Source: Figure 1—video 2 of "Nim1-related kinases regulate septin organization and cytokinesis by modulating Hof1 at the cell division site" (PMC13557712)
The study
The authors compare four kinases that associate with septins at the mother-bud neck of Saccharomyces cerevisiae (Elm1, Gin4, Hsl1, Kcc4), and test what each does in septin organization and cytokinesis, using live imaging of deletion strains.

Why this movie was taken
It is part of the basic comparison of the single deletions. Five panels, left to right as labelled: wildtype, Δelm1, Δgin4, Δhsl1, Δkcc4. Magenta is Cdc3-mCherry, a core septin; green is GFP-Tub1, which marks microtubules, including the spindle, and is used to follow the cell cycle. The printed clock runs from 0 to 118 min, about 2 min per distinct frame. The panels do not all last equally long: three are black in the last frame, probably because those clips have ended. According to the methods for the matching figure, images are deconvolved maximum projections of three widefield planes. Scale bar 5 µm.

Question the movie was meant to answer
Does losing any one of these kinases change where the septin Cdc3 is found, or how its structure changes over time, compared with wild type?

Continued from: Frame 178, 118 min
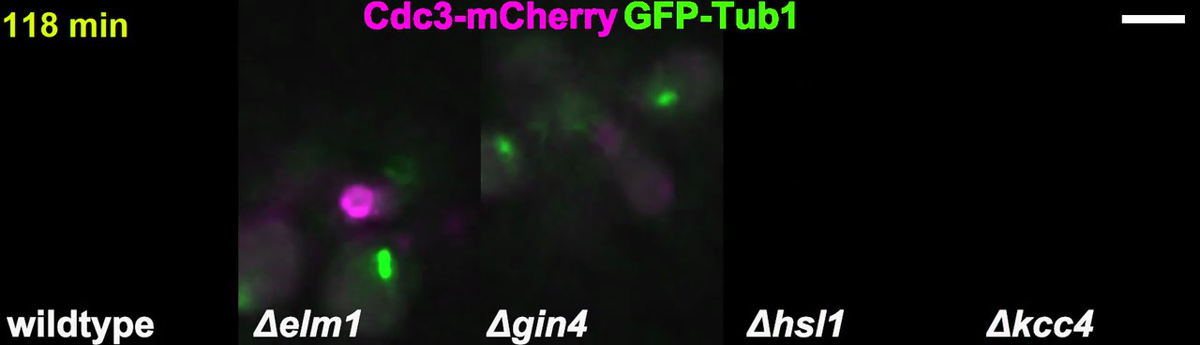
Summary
Septins build a collar at the yeast bud neck that stays in place as the spindle passes through, then remodels around mitotic exit. Wild type did this in order: a compact Cdc3 collar from 0 min, spindle crossing at 28 min, a double ring as the spindle parted at 40-42 min, and separated halves by 56 min. Δkcc4 crossed at 18 min and remodelled at 34-36 min, though its two bands were less clear. Δhsl1 kept a thick collar, crossed at 40 min and split clearly by 64 min.

In Δelm1, most Cdc3 left the neck for the bud by 12-30 min, reached the tip as a cap at 48 min, then faded as neck Cdc3, rising from about 22-28 min, recovered before the spindle crossed at 62 min. Δgin4 behaved alike with weaker signal: Cdc3 moved outward and faded at 16-34 min, a separate neck focus appeared at 28 min and brightened about fivefold by 60 min, and the spindle crossed by 62 min and parted at 74 min, without an orderly double ring. After division, the mutants gathered Cdc3 beside old necks, probably at new bud sites, but in Δelm1 and Δgin4 septins then spread outward with the bud.

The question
Yes, but only partly answered. Losing Elm1 moves septins off the neck into the bud (30 and 48 min), with late recovery (62 min) and uneven remodelling (84 min). Losing Gin4 also lets septins leave with the growing bud (22-30 min, and again at 106-118 min) before a small neck structure re-forms (28-62 min); a neighbouring Δgin4 cell spreads its septins too (58-74 min). So both kinases seem to matter more for keeping septins at the neck than for recruiting them. Losing Hsl1 or Kcc4 leaves neck placement close to wild type (30 min), and both collars still remodel; other work also reports no obvious septin defect without either one (PMC11433133). A few cells per strain, different starting stages and unequal clip lengths cannot give frequencies, exclude subtle Hsl1 or Kcc4 effects, or show that Cdc3 levels differ. Saturated display in the bright collars and slight focal drift weaken brightness comparisons, and no wild-type, Δhsl1 or Δkcc4 clip lasts into the next bud.

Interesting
1. Neck septins recover before anaphase in two Δelm1 cells (about 22-62 and 90-104 min) and in Δgin4 (28-62 min), so neither kinase alone is essential for it. Each might cover for the other, or a mitotic signal might restore the neck by another route. I am fairly confident of the recovery, not its cause. Photoconverting bud septins would show whether they return or new ones assemble; depleting Gin4 acutely in Δelm1 would test mutual cover.

2. Δelm1 and Δgin4 look alike: septins assemble, move off with the bud, then return to the neck. In other work, Gin4 brings Elm1 to the neck and Elm1 activates Gin4 (PMC11433133), and without Elm1 mostly the daughter half of the hourglass is lost to the bud cortex (PMC8656427), so the two may act in one stabilizing pathway. Confidence is moderate. Tethering Elm1 to septins in Δgin4 would test it.

3. Δelm1 and Δgin4 keep short spindles for about 60 min before anaphase. Hsl1 and its partners promote Swe1 phosphorylation at the septin ring, which leads to its destruction (PMC7876276), so septin defects might stabilize Swe1 and delay mitosis. Confidence is low because cells are unsynchronized. Synchronized cells with and without *SWE1* would test it.

4. The Δhsl1 collar looks thick and splits clearly only about 4 min after its spindle parts, whereas wild type splits as the spindle parts. Hsl1 might promote remodelling, or bright signal may hide the gap. Confidence is low. Super-resolution imaging of many cells, timed against a mitotic-exit or actomyosin-ring marker, would distinguish these.

